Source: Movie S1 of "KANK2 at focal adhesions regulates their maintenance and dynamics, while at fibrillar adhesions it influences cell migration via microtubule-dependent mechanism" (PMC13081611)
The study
The authors work with the human melanoma cell line RPMI-7951 grown on uncoated surfaces. They use siRNA to knock down integrin subunits, talin1, talin2 or KANK2 (an adhesion protein linked to microtubules), and test what this does to adhesions, cytoskeleton and migration.

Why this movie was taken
It is the control siRNA (non-specific) movie of a set of four; the others have talin2, integrin α5 or KANK2 siRNA. Cells stably express EB3-Dendra2 (green), a fluorescent fusion of end-binding protein 3, which binds the growing tips of microtubules. Live confocal imaging, 63× oil objective, 3.5× zoom, 48 h after transfection. Frames are 33 s apart, for about 5 min per cell; this file has 9 frames. It is a single panel with no printed clock. The white scale bar at bottom right has no label and its length is not stated for this movie. The authors tracked tips by hand in ImageJ.

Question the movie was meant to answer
Where is the EB3 signal in control cells, how does it change from frame to frame, and how fast do microtubule ends grow?

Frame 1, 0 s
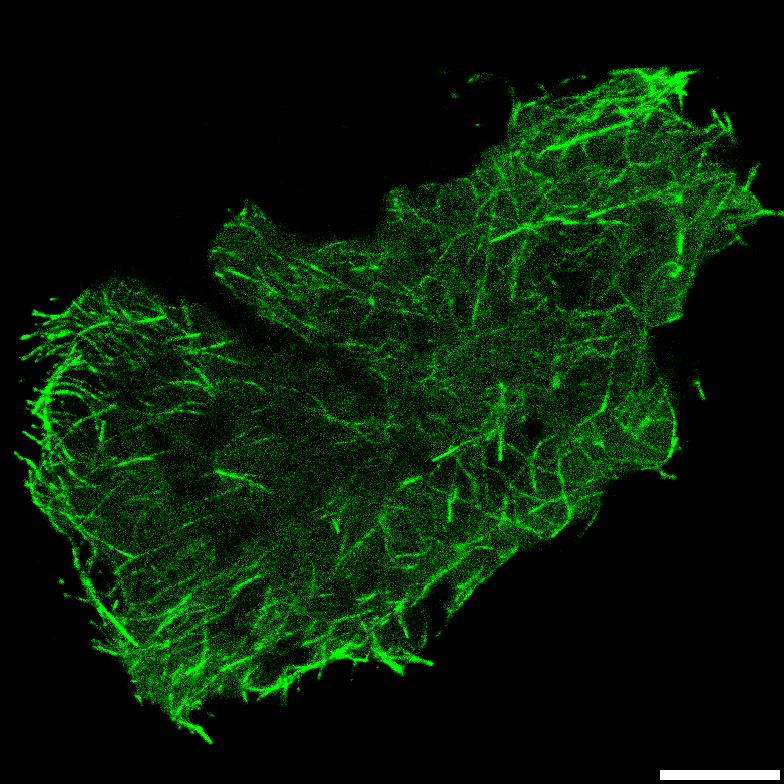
The control melanoma cell holds a dense microtubule array whose filaments reach the cortex all round its edge. EB3 recognises the GTP-like tubulin cap at a growing end, so it normally marks a short comet that fades within seconds as the lattice behind matures. Here EB3-Dendra2 forms short bright streaks, probably growing tips, but also long, curved, fainter filaments, so some of it is decorating the microtubule lattice. EB3 also binds mature GDP lattice in vitro, more strongly than EB1 or EB2 (PMC6398475), so abundant EB3 could do this. The diffuse haze is probably unbound cytosolic EB3.

Microtubules are packed most densely at the margins. In the rounded lobe many fan out and end at the edge, while others bend and run along it, as though deflected by the cortex; thick, bright stretches are probably bundles. The interior holds sparser, isolated streaks. A dark cleft between lobes leaves open whether this is one cell or two in contact.

Integrin adhesions lie at the membrane beneath this array. In other cells, KANK1 binds talin and brings cortical microtubule-stabilising complexes to adhesions (PMC4995097), which is why talin2, integrin α5 or KANK2 loss might alter plus-end growth. This cell sets the baseline. A single frame shows neither speed nor which ends are plus ends, and at 33 s intervals a fast tip could move several micrometres between frames, so following one tip may be uncertain.

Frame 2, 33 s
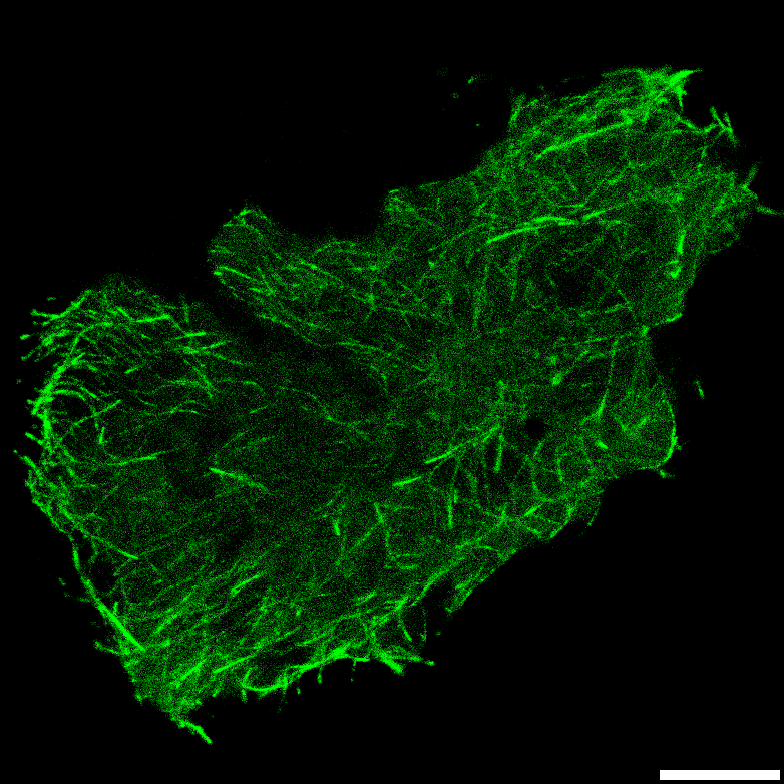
Over 33 s many of the cell's bright EB3 streaks advance at one end, so they are growing microtubule tips. Two neighbouring interior streaks each extend by about 0.06 of the scale bar toward the rounded lobe; an isolated streak nearer that lobe gains about 0.04, and the thick bundle along the lower flank about 0.08. Other interior streaks lengthen toward the lower flank. Only one end of each moves while the cell outline stays still, which fits tubulin addition at plus ends rather than stage drift.

The steps are short compared with the streaks themselves, so much of each bright streak is the same stretch of microtubule as before, and EB3 is staying on it longer than on an ordinary comet. Extra EB3 on the lattice or bundling could do this. Fainter filaments around the dark, probably nuclear region appear or fade; growth, shortening, sliding or movement out of the confocal plane could each explain that.

At the lobe's margin the fan and edge-following bundles persist, which suggests stabilised microtubules, although no adhesions are labelled here. In the narrow process at the far tip of the upper lobe, EB3 signal drops sharply while the cytosolic haze is unchanged, so its microtubules have probably shortened or left focus rather than bleached.

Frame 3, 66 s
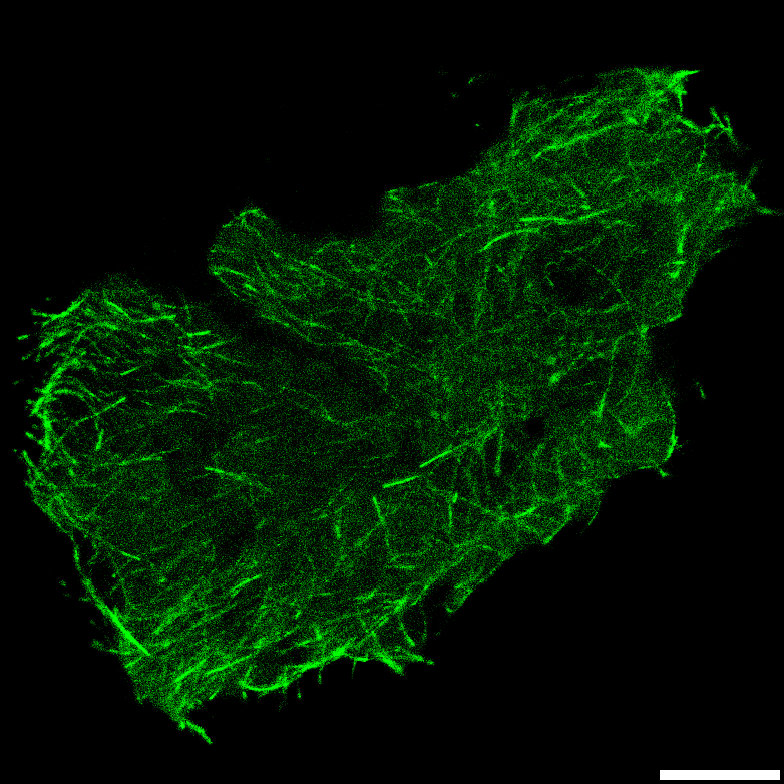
Several microtubules lengthen slowly, and their ends advance in different directions. In the interior, two neighbouring bright segments extend toward the rounded lobe by under a tenth of the scale bar. One keeps its rear nearly in place, so it has lengthened, which favours tubulin addition at the tip over sliding. In the other, the front advances while EB3 behind it dims, as expected when new lattice binds EB3 strongly and older lattice loses it. Just ahead of them a third streak, lying across their line of travel, grows by about 0.05 toward that line. Elsewhere a tip near the lobe margin moves the opposite way, and the thick bundle along the lower flank also extends. These varied directions in a nearly still cell rule out drift or flow of the whole array.

In HT-1080 cells EB3 stays at a given stretch for about 2 s, and comet length follows growth speed (PMC8606533). Such slow growth should therefore give short comets, so the length of these streaks suggests extra EB3 on the lattice, or bundling. One short interior streak fades, through shortening, EB3 loss or leaving focus.

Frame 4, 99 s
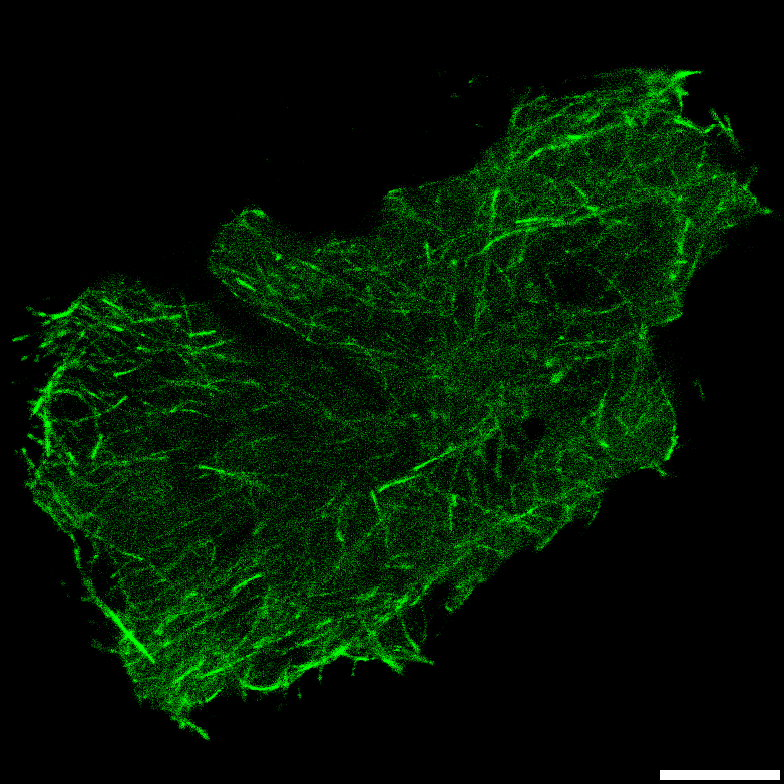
Slow growth continues at many of the same ends, so the stepwise advance is sustained. The two neighbouring interior segments have advanced again toward the rounded lobe and now form an almost continuous line: the trailing one has filled the gap behind the leading one. They probably lie along a shared track, perhaps two microtubules in one bundle. The microtubule lying across their path has grown too, so its tip and the leading tip are converging. A separate streak nearer the lobe, another close to its margin and the lower-flank bundle also lengthen, each by about 0.06–0.08 of the scale bar.

The upper lobe grows faster. A short bright end there becomes a long streak whose front has moved about 0.1 toward the upper margin, so new growth explains it better than a focus change. A streak near the notch gains about 0.11. If the bar were 10 µm, the whole range would be about 0.7–2 µm/min, well below the roughly 14 µm/min measured with EB3 in HT-1080 cells (PMC8606533); faster tips could escape matching at this interval.

Not every end keeps growing. The tip that had moved away from the lobe margin barely advances while EB3 behind it dims, suggesting a pause. The cortex hardly moves, so these tips grow without visible protrusion.

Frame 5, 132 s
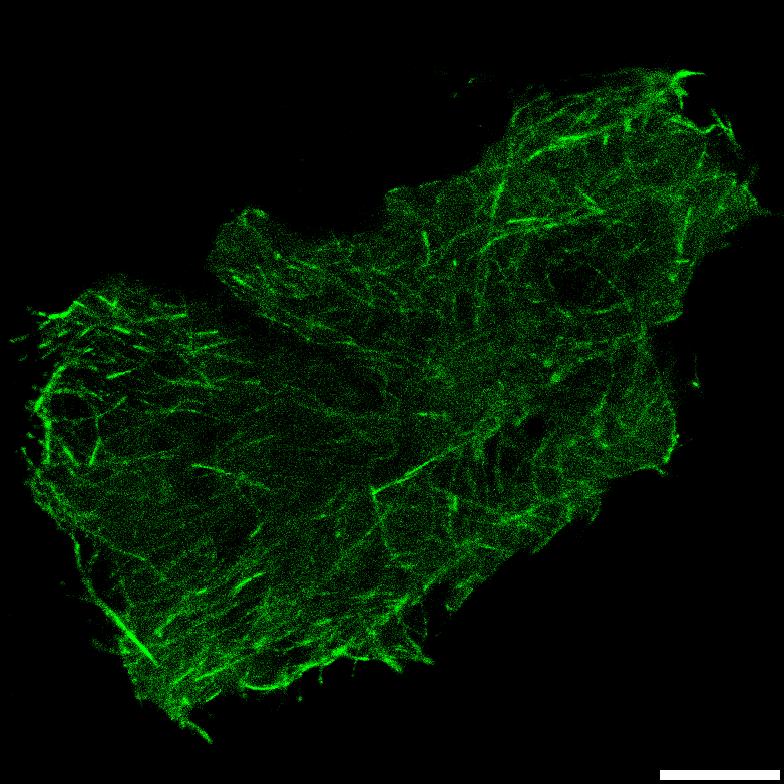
Plus ends keep growing throughout the cell, but at different rates. In the upper lobe, a short streak near the notch, one beside the opposite edge and the streak pointing toward the upper margin each advance by roughly 0.08–0.09 of the scale bar, although the front of the last is becoming indistinct. The lower-flank bundle gains only about 0.04, and the isolated streak nearer the rounded lobe about 0.06. If the bar were 10 µm, this would be about 0.7–1.7 µm/min, still slow for EB3-marked ends.

The paired interior segments are now continuous along their shared track. Their leading end advances by about 0.05 and meets the filament lying across its path. That filament is itself a growing microtubule: its own tip has just passed the meeting point, moving at an angle to the track. So two growing ends have arrived at one place at nearly the same time, and contact between them could now affect either.

New short streaks appear in the interior as a hooked one fades; fresh growth and shortening could explain this, but so could EB3 redistribution or focus. The cortex remains nearly still, so growth is still not coupled to visible protrusion.

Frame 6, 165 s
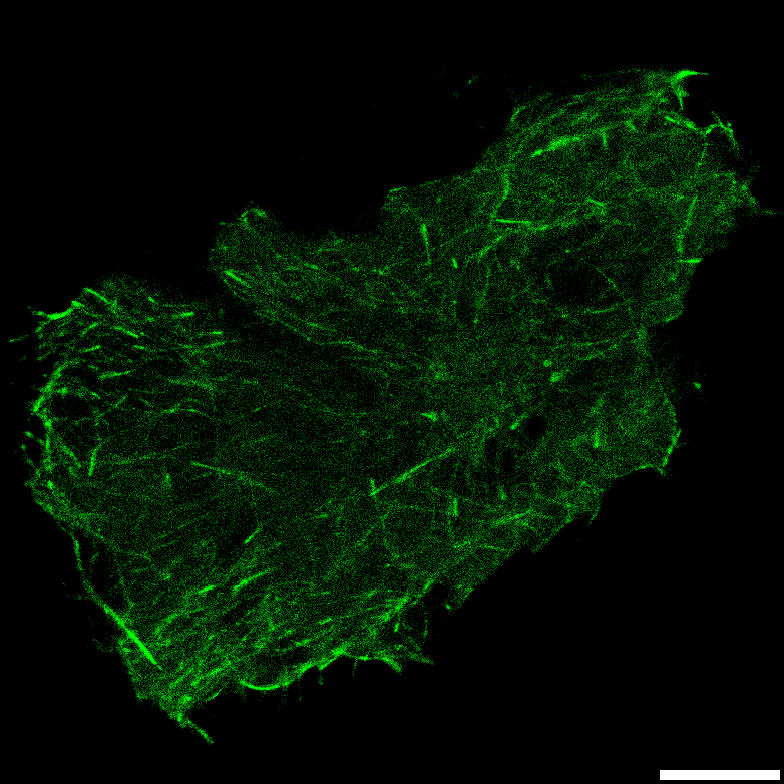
Growth at individual plus ends is becoming intermittent: some tips keep advancing while others have stalled. The leading end of the paired interior segments gains only about 0.01 of the scale bar at the crossing filament, so it has probably paused there. Farther back on the same track a second bright front, probably the trailing microtubule, still moves forward. The crossing microtubule also keeps growing: its tip now stands clear of the track as a short spur, about 0.07 farther on. Contact has therefore not stopped both partners. The isolated streak nearer the rounded lobe also stalls, with no comparable crossing visible at its tip, so a pause need not depend on contact.

In the upper lobe, a streak running across the cell and another beside the far edge each advance by about 0.1 of the scale bar, or 1.8 µm/min if the bar were 10 µm. A short streak grows similarly and now reaches the nearby edge without pushing it outward. A formerly straight microtubule there now looks bent as its EB3 fades, perhaps buckled by local forces. The lower-flank bundle's tip barely gains.

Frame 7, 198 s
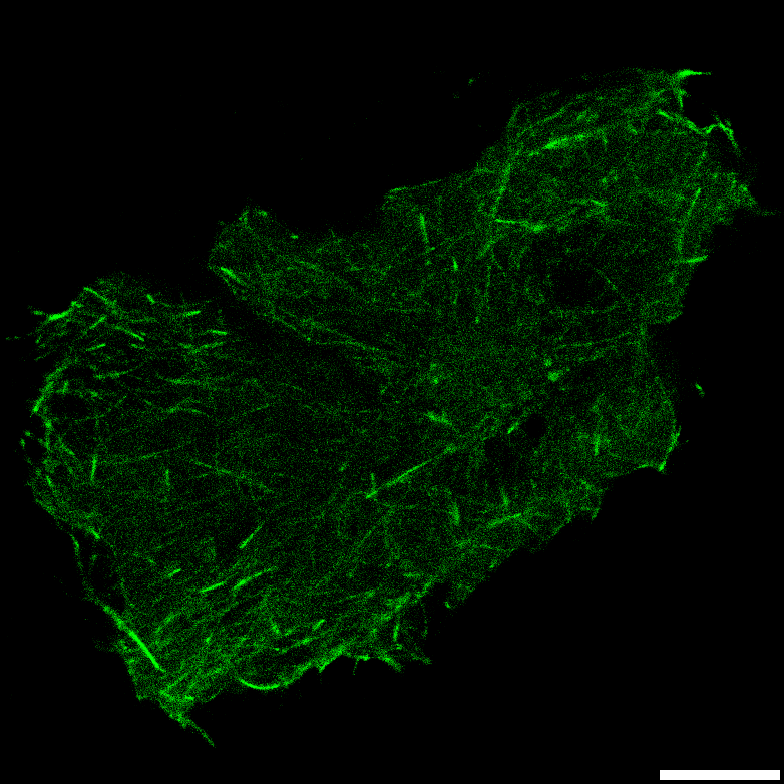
Stalled plus ends can start growing again. The leading end of the paired interior track has now passed the crossing filament, gaining about 0.05 of the scale bar in its original direction, so its halt was a pause rather than a permanent block. The crossing microtubule has grown on by about 0.04 in its own direction, confirming that the spur is its tip. The lower-flank bundle gains about 0.04, and an interior streak pointing toward the lower flank about 0.06.

In the upper lobe, the tips near the notch and beside the far edge each add about 0.06–0.08, or 1.1–1.5 µm/min if the bar were 10 µm. The streak running across the lobe, by contrast, has halted where it meets another filament. The isolated streak nearer the rounded lobe, which had stalled, now loses its bright EB3 end with little change in position. Loss of the GTP-like cap could do this without shortening yet, though a focus change remains possible.

The cortex shows no protrusion. A short stretch of the upper lobe's far edge instead recedes by about 0.1 of the bar, near the tip of the short microtubule there, while that tip keeps extending. So microtubule growth at this edge does not push it outward.

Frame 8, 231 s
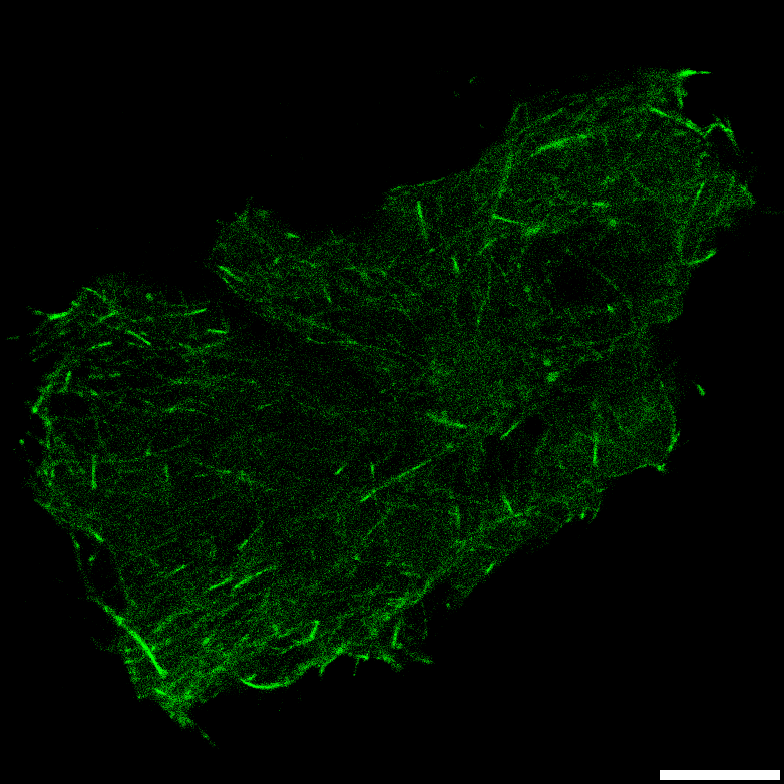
A plus end that reaches the cortex can keep growing by turning. The short microtubule at the upper lobe's far edge adds about 0.08 of the scale bar, but its formerly straight tip now curves along the margin, with little outward push on the edge. The cortex probably deflects it; guidance by cortical or adhesion proteins is possible, but none are labelled.

Elsewhere growth continues in many directions. Ends near the notch and in the cell centre gain about 0.10–0.12, while the interior track and lower-flank bundle gain about 0.05, or roughly 1–2 µm/min if the bar were 10 µm. EB3 dims at the track's rear as its front advances, consistent with lattice maturation, though overall bleaching adds to it. The tip of the crossing microtubule has moved on by about 0.07 and is now some 0.2 beyond the track, so both microtubules have outgrown their meeting point.

The upper-lobe streak that had halted at a crossing filament creeps forward by only about 0.04, and its end swings slightly, perhaps because it is held against that filament. Another interior streak loses most of its EB3, through cap loss or leaving focus.

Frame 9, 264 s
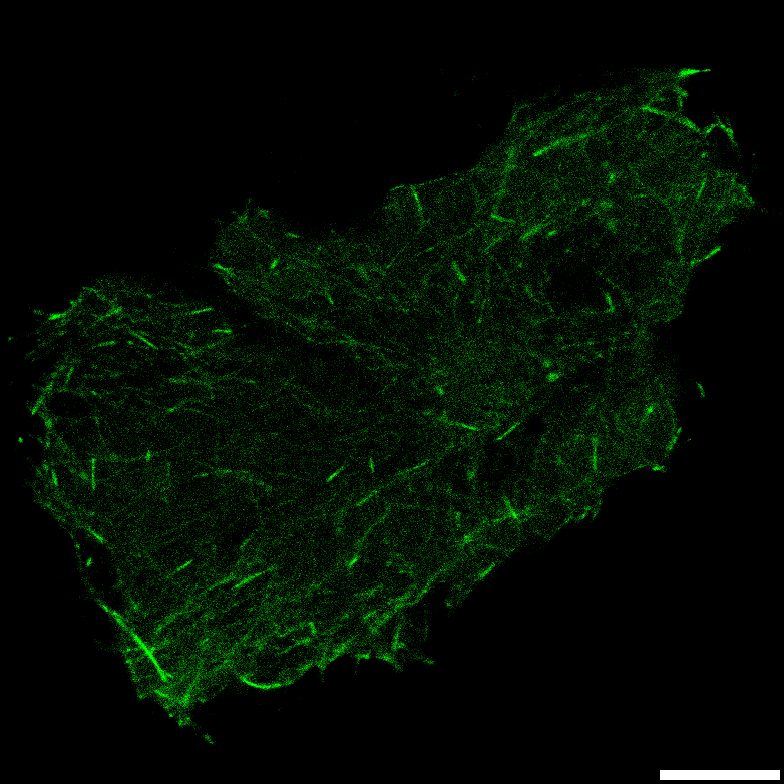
Growth continues at many plus ends while others stall or lose their EB3. The fastest tip here, near the notch, gains about 0.13 of the scale bar and reaches the upper margin. Ends in the cell centre and interior add about 0.1, while the interior track and lower-flank bundle add about 0.05, or roughly 1–2.5 µm/min if the bar were 10 µm.

In the interior, a bright spot at the end of a faint filament becomes a streak about 0.09 longer, probably through renewed tubulin addition, though a focus change could contribute. Of two parallel streaks toward the lower flank, one dims without visibly shortening and the other stays bright but barely advances, so neighbouring ends behave independently. A tip inside the rounded lobe that had been growing toward the lower flank also stops. The upper-lobe streak gains almost nothing at its crossing filament.

At the far edge, the microtubule keeps its curve: its older part lies where it did before, and its tip adds about 0.05 in the turned direction. This supports deflection along the margin rather than a brief bend. The outline is otherwise nearly fixed.

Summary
Microtubules in this control melanoma cell keep adding tubulin at scattered plus ends while most of the cell outline barely moves. In other cells, EB3 binds the GTP-like cap and leaves as the lattice matures. At 0 s, EB3-Dendra2 marks streaks and also long filaments and marginal bundles, so it decorates lattice as well as tips. From the first interval, 0–33 s, many ends advance in small steps and in different directions, which argues against drift or bulk flow. Two interior segments become one track by 132 s and meet a crossing microtubule that is itself growing; the track's front pauses by 165 s and resumes by 198 s, while the crossing tip keeps going. A tip near the notch grows from 66 s and reaches the margin by 264 s, while the lower-flank bundle lengthens slowly throughout. Another tip meets the far edge by 165 s and grows along it at 231–264 s, where the edge has locally receded. Other ends stall or lose EB3. Haze, filaments and bundles dim progressively, leaving mainly short, separate streaks by 264 s. Haze falls to about 0.4 of its start, and similar steady dimming occurs in the three knockdown movies, so bleaching probably explains most of it; it is not evidence of microtubule loss.

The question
The movie answers this partly. EB3 lies on interior streaks, long filaments and dense marginal bundles (0 s), then mostly on short streaks in the interior and near the edge (198–264 s). While they are growing, trackable ends usually gain 0.04–0.11 of the scale bar per 33 s, with a typical step near 0.06 and a maximum of about 0.13; stalled ends gain 0.01 or less. If the bar were 10 µm, that is about 0.7–2 µm/min, at most 2.5; over the whole movie the lower-flank bundle averages about 0.9 µm/min. EB3 comets in HT-1080 cells move at about 14 µm/min (PMC8606533). The 66, 132, 198 and 264 s frames show this best. Absolute speed is unresolved because the bar is unlabelled, and faster or short-lived tips may be missed at this interval. One control cell cannot show knockdown effects.

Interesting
First, the EB3 streaks are long for such slow growth. A streak 0.2 bar long at these speeds implies EB3 stays for about a minute or more, rather than the roughly 2 s measured in HT-1080 cells (PMC8606533). Cap maturation may be slow, or excess EB3, bundling or low temperature may be responsible. Confidence is moderate. Imaging every 1–2 s at 37 °C in low expressers, with a tubulin label, would test it.

Second, haze and filaments fade to about half or less, but the brightest tips keep about 0.8 of their signal. Bleaching would dim the whole pool, while growing ends keep offering strong new EB3 sites; saturation of bright pixels at the start also hides part of the tips' loss. Confidence is high for the dimming, moderate for bleaching, low for the tip difference. Varying laser dose without saturation, and comparing EB3 with a far-red tubulin dye, would separate them.

Third, two tips stalled at crossing filaments: the interior one resumed after one interval, the upper-lobe one only crept. Steric contact or crosslinkers could slow growth, but the interior partner did not stop, and another tip stalled with no obvious crossing, so coincidence is possible and confidence is low. Fast 3D imaging could compare pause rates at true contacts with those elsewhere.

